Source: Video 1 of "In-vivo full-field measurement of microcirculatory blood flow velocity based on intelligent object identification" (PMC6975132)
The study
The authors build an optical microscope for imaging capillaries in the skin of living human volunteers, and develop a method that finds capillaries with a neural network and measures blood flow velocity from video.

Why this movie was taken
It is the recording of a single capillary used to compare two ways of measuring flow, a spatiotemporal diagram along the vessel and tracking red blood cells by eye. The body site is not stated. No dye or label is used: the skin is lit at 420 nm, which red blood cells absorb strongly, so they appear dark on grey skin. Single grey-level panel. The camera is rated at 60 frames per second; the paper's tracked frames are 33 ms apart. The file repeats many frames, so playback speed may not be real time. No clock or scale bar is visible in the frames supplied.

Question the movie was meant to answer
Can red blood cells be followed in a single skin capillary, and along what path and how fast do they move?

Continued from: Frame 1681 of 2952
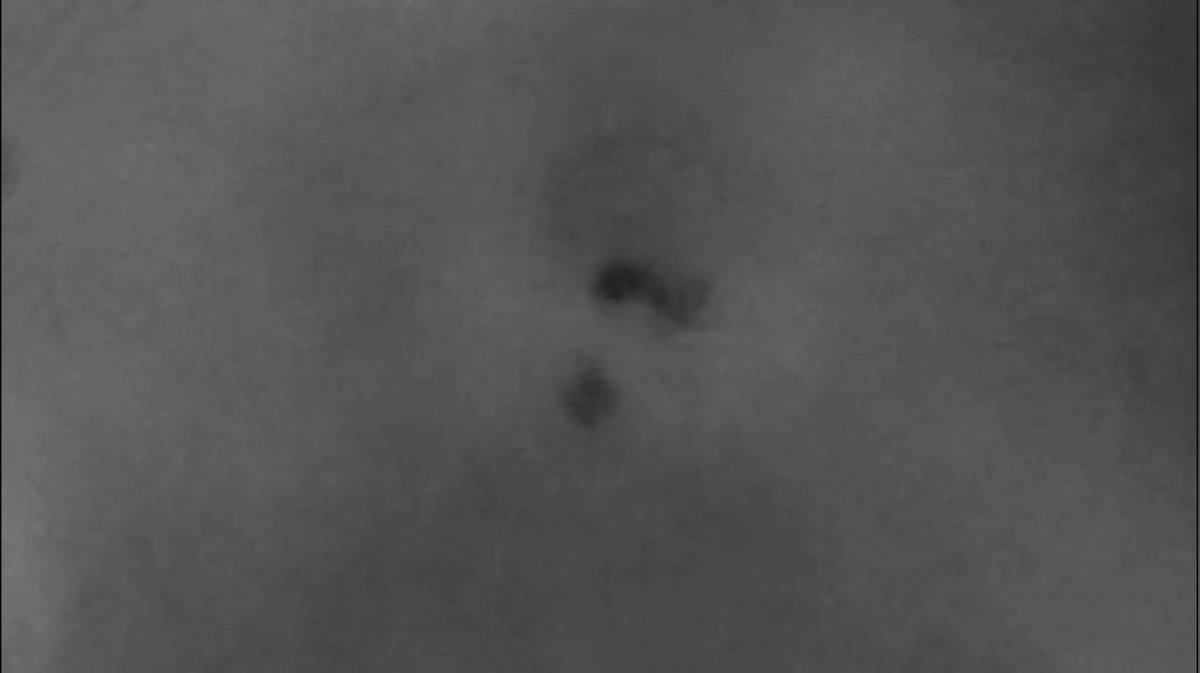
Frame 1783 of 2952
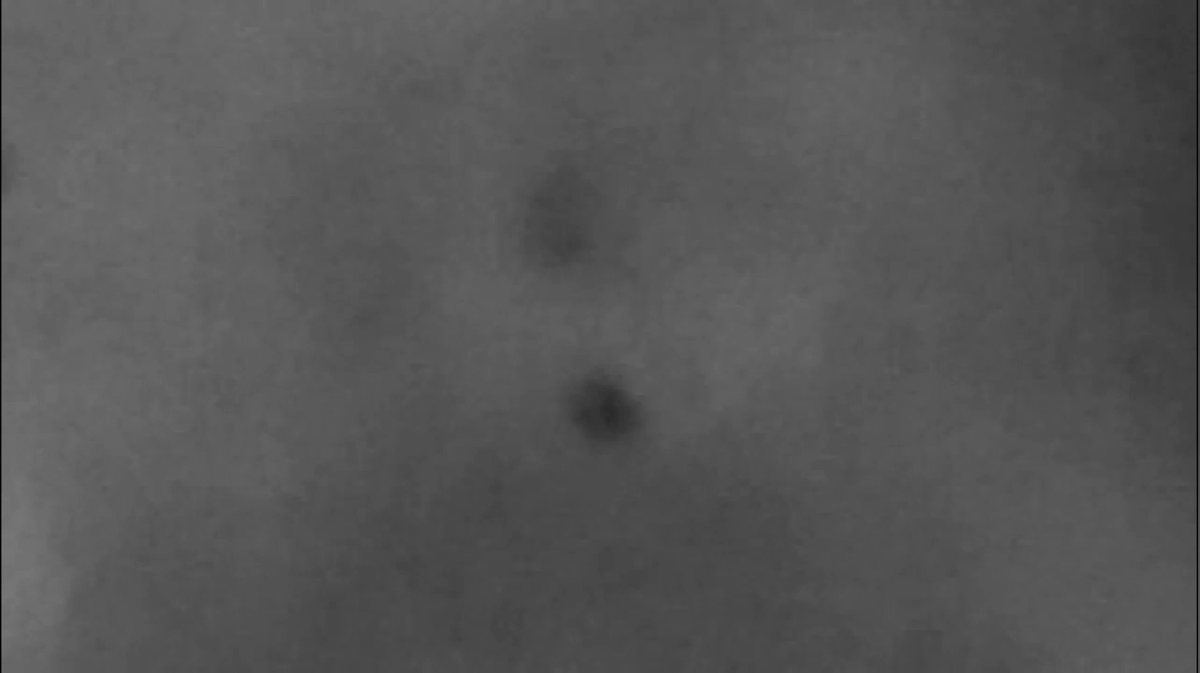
The capillary resumes faster transport after its slow spell, then slows again. The rear group, last seen in the outer limb, rounds the bend, climbs the longer limb and reaches the far end in about five pictures. A paler train fills the outer limb and bend behind it and follows it up the longer limb. The upstream patch darkens, and a further train comes down the outer limb.

That last train becomes a dense rod in the longer limb and then moves in smaller steps: it needs about four pictures to climb from there through the arch, leaving only faint cells at the far end. Pale cells in the outer limb again look much darker once past the bend.

A later compact group moves from the outer limb to the bend in four pictures, by small, nearly equal steps, so flow is still slow. Recovery between the two slow spells argues against a lasting downstream blockage; pulsation, arteriolar tone or a brief obstruction remain possible.

The upstream patch is dark again, so another delivery is probably near.

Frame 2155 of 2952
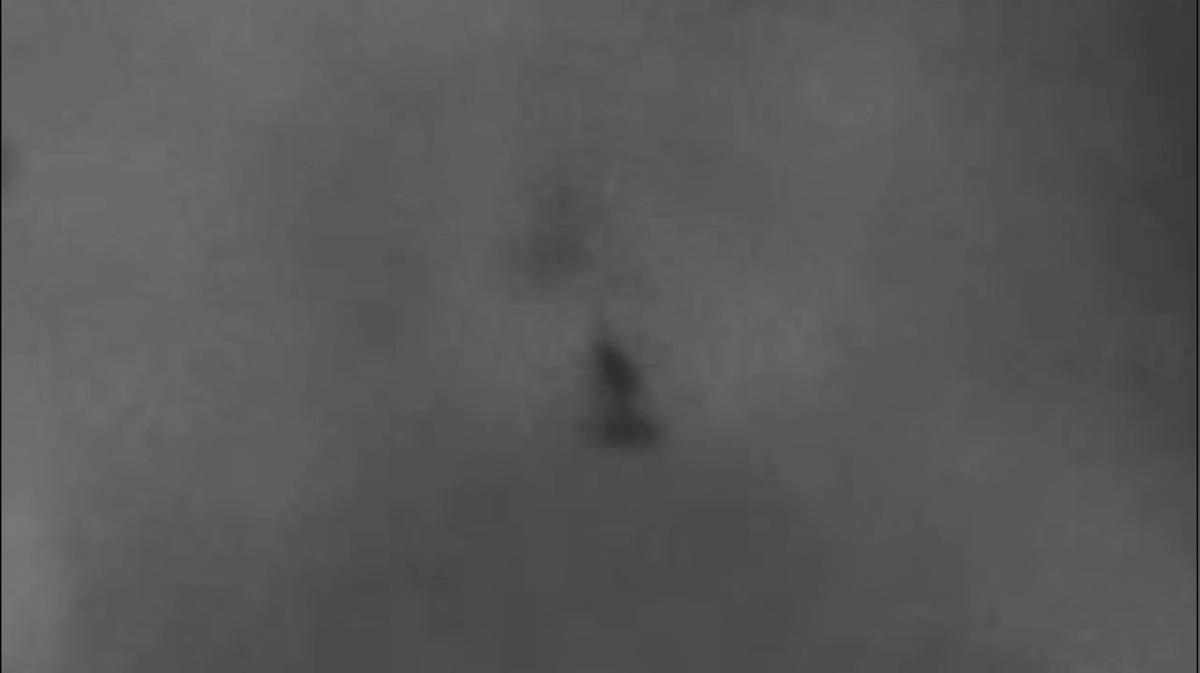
The capillary changes pace and supply several times, between short plasma gaps. The compact group at the second bend climbs the longer limb and reaches the arch within two pictures, so the slow spell has ended and flow has recovered. The train behind it drains, and the visible path clears briefly until the upstream patch darkens and new cells reach the outer limb.

Short groups then pass in order, outer limb to bend, bend to longer limb, longer limb to arch. Cells cross the path in far fewer frames than this interval lasts, so the similar patterns along it are made by many different groups. Flow slows once for a few pictures as a group descends the outer limb, and an apparent halt later is one held picture.

The path then clears again, with the patch faint too, so the plasma gap probably extends upstream. A fast train crosses in about four pictures. Two compact groups then come down the outer limb in smaller steps and close up at the bend, where they now lie, the leader already low in the longer limb and the patch dark behind them. Both supply and speed vary; the slow spells show no clear regular rhythm to tie to the heartbeat.

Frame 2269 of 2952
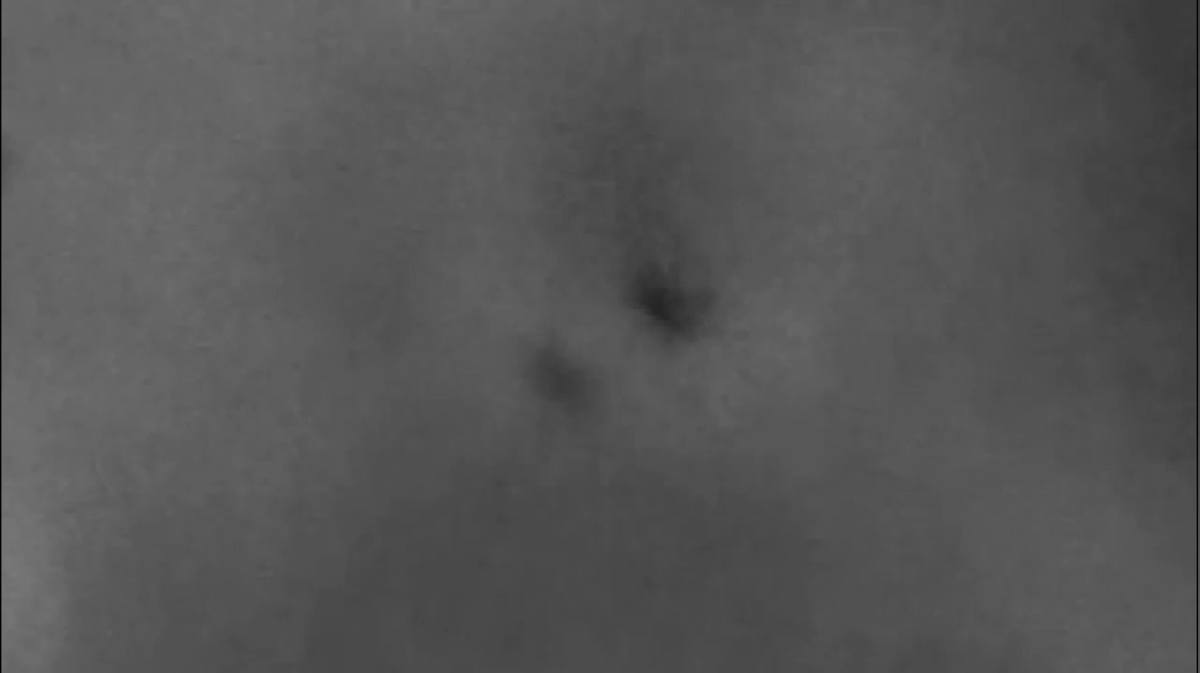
The capillary passes a run of short red-cell groups at modest pace, then clears a longer train much faster. The cells at the bend and lower longer limb climb to the arch and leave at the far end, and others replace them every few pictures: each enters the outer limb pale, rounds the bend, climbs the longer limb and fades at the far end. Flow slows partway through this run, with groups in the outer limb, bend and longer limb all taking small steps.

A single rod then climbs the longer limb with plasma behind it. The upstream patch darkens, and a dense train fills the outer limb to the bend; it passes the longer limb and reaches the arch about three pictures later, in steps two to three times those of the slow run. Cells now gather at the far end, with a faint group following in the outer limb. Supply and speed rose together here, although elsewhere in the record they vary separately.

Diffuse darkening now extends from the far end, in a place separate from the upstream patch, and it appeared just after cells filled the far end. It is probably the drain descending into the dermis.

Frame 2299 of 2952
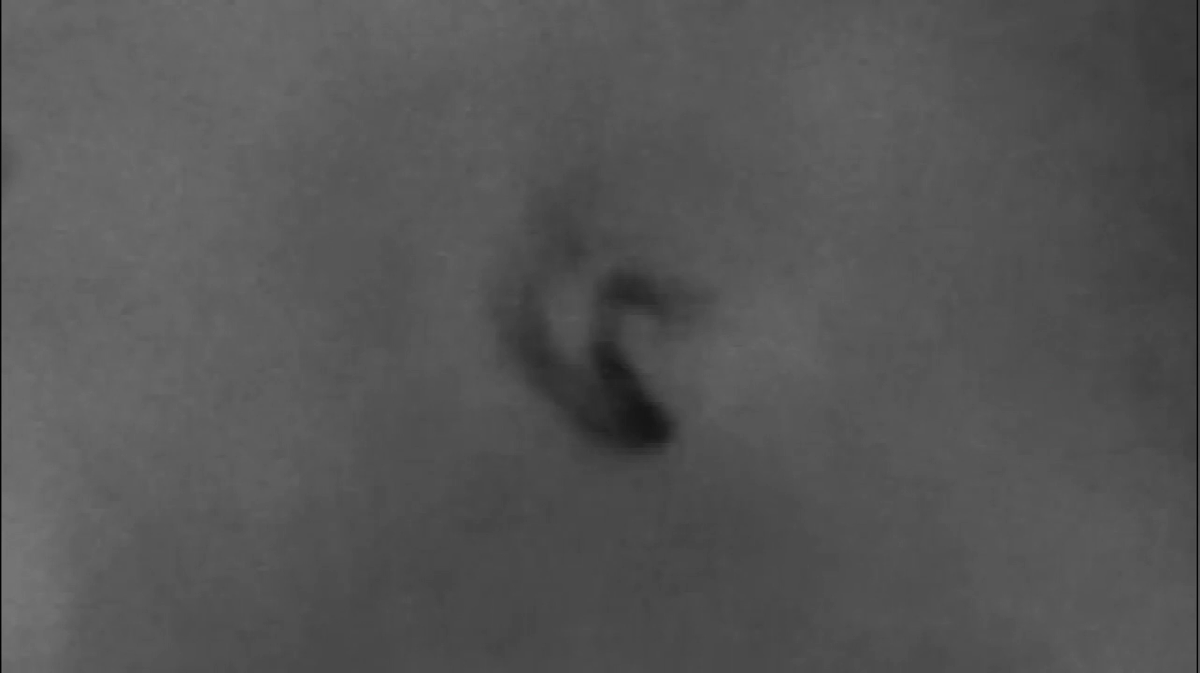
The capillary is moving red cells slowly enough for individual groups to be followed, giving a very clear view of the path. The faint group in the outer limb reaches the second bend, climbs the longer limb, rounds the arch and is probably the one fading at the far end. A second group repeats those steps as far as the arch at a similar or slightly slower pace, with plasma between them. Matching order and small steps make replacement by other cells unlikely and confirm outer-limb-to-arch flow.

Supply then rises: behind these groups, cells enter the outer limb until they almost fill the path. Because the groups ahead do not visibly accelerate, closer packing of incoming cells, probably from uneven division upstream, explains this better than faster flow.

The haze beyond the arch fades after the earlier train has left the far end, while the upstream patch beside the outer-limb entrance darkens just before the new train arrives. These are two places with opposite timing, one following the departing cells and one preceding the incoming cells, which fits a separate deep drain and deep feed. Absolute speed still needs a scale and true frame timing.

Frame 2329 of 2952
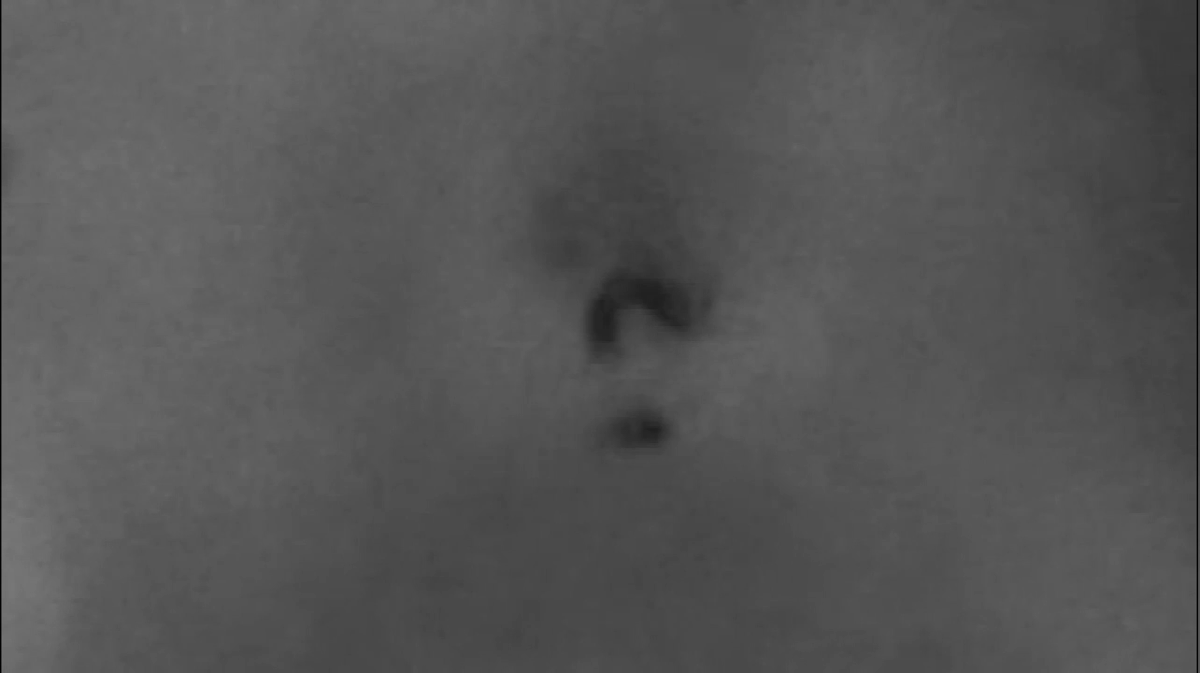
The capillary is draining its long train of red cells through the arch. The rear of the train can be followed in small steps: it shortens down the outer limb, leaves the second bend and climbs the longer limb. A paler group at the train's rear, probably separated by a plasma gap, follows to the bend, so outer-limb-to-arch flow holds. Steps at the start of the interval are smallest, so flow is slow while the capillary is fullest, then recovers slightly.

That trailing group darkens as it reaches the bend. If no cells joined it, the dark bend comes mainly from geometry, with the tube steep or in sharper focus there, though cells bunching could add to it.

While the outer limb empties, a diffuse haze builds beyond the arch, as expected if departing cells enter a deeper drain. The upstream patch reappears beside this haze only at the end, consistent with a separate feed carrying the next cells.

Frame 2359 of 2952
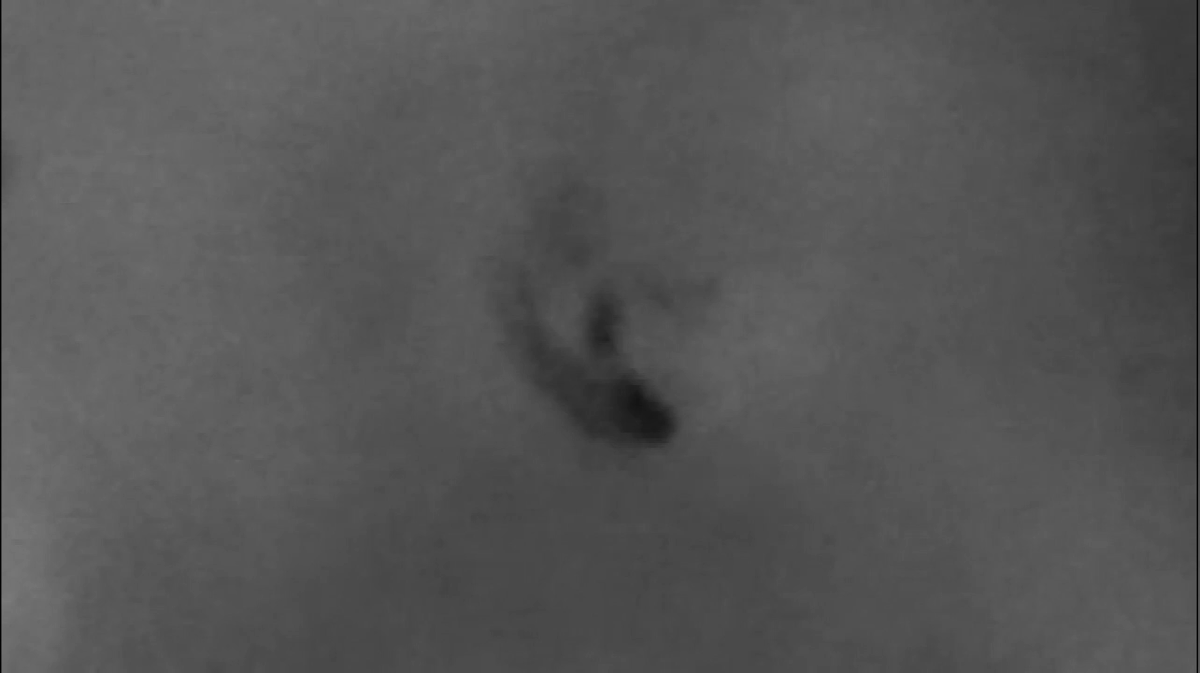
The capillary finishes draining its long train and takes in a new one, while short groups between them travel the same route in order. The group that trailed at the second bend climbs the longer limb, rounds the arch and is probably the faint remnant at the far end. A paler group follows through the bend and is probably the rod now in the longer limb, with a longer train filling the outer limb and bend behind it.

At the bend, that following group compacts, darkens and barely advances while the train closes on it; a narrow gap then reappears as it climbs. This favours a steep bend hiding motion in depth, though brief crowding could add to it. Groups along the path take smaller and larger steps nearly together, as expected if flow varies through the whole tube, but repeated frames could mimic this.

The upstream patch preceded the new cells, supporting it as feed. The haze beyond the arch fades after the old train leaves, consistent with a separate drain.

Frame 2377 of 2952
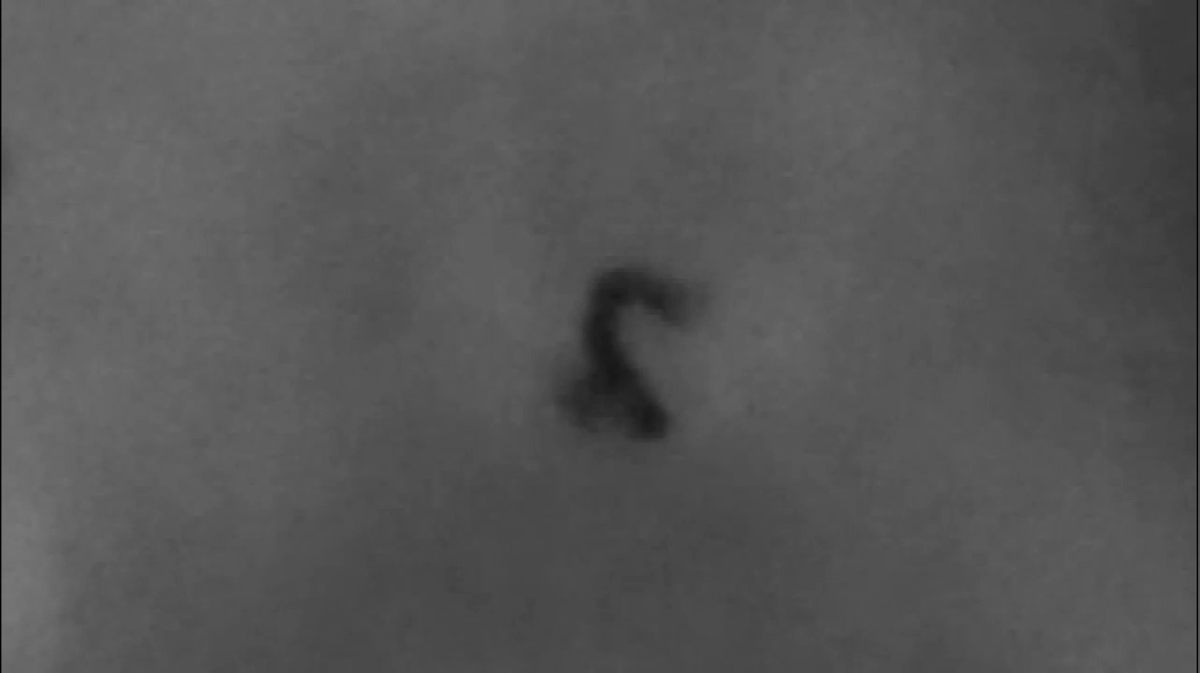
The capillary carries its newest train of red cells from the outer limb into the arch, with a plasma gap following. The rod ahead moves from the longer limb to the top of the arch as the train climbs behind it. The plasma gap between them is then no longer visible, so the train probably caught up with the rod or replaced it as it left.

The upstream patch clears while cells still line the outer limb, as expected if its cells fed that tail. The tail then withdraws to just before the second bend in one large step, which is probably faster flow, although cells leaving focus could exaggerate it. Any standstill at the very end is probably a picture shown again, because the tail keeps moving whenever the picture changes.

The train's front shifts far less at the far end than its rear, probably because leading cells descend out of view. Haze beyond the arch is still faint; since the dense front has only just reached the far end, a deeper drain would not yet have filled, so this does not count against it.

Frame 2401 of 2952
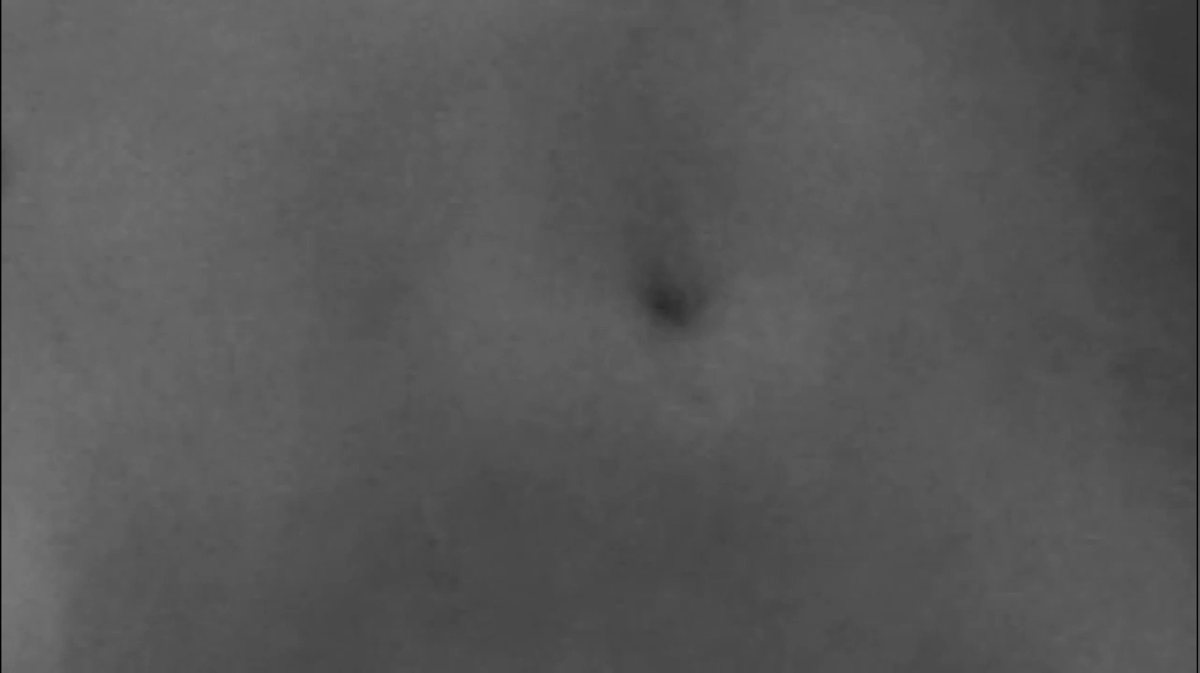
The capillary empties its train through the arch, and the train's rear can be followed almost to where it leaves view, in the same direction as before, outer limb to arch. The rear leaves the outer limb, pulls away from the second bend, climbs the longer limb, rounds the arch and is probably the faint remnant at the far end. Plasma probably fills the cleared path behind it.

The rear climbs well, then takes a step about a third as long, then moves well again. Flow probably slowed briefly, though unevenly spaced pictures could mimic this. At that point the train pales between a dense rear group and the cells in the arch. It was therefore probably several closely spaced groups rather than one evenly packed column.

A diffuse haze builds beyond the far end only after the far end has filled, and grows as cells leave, while the outer limb and upstream patch stay clear. With no cells arriving, it cannot easily be the feed, so a deeper drain is the best reading.

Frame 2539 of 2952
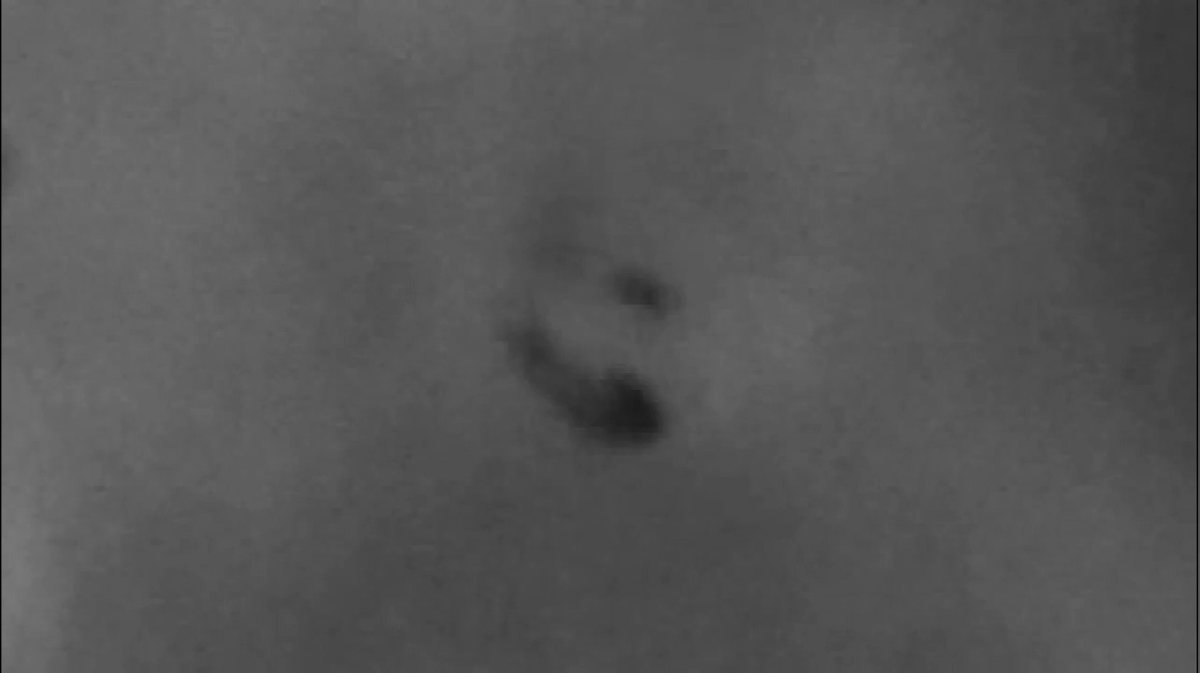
The capillary stays free of red cells for its longest visible gap yet, then receives three small groups and a longer train. The remnant at the far end and the haze beyond it fade together while no cells reach the outer limb, so that haze was probably the deeper drain rather than the feed. The upstream patch is faint too, so the gap probably extends upstream. Its length is uncertain: the last 25 frames or so are one held picture, and when the picture changes a group is already in the arch and another at the bend, so some flow was probably not recorded. Plasma is invisible here, so it may have kept flowing or stopped; uneven cell entry, a white cell or a brief upstream constriction could each explain the gap.

The group at the bend climbs the longer limb and lingers at the arch's far end. A second group comes down the outer limb in small steps as the first one creeps, then climbs and rounds the arch. A third follows the same route and is the one now at the arch. Each keeps its place in the order, so they are three deliveries, not one. The patch darkens before the new train fills the outer limb and bend, again supporting it as the feed.

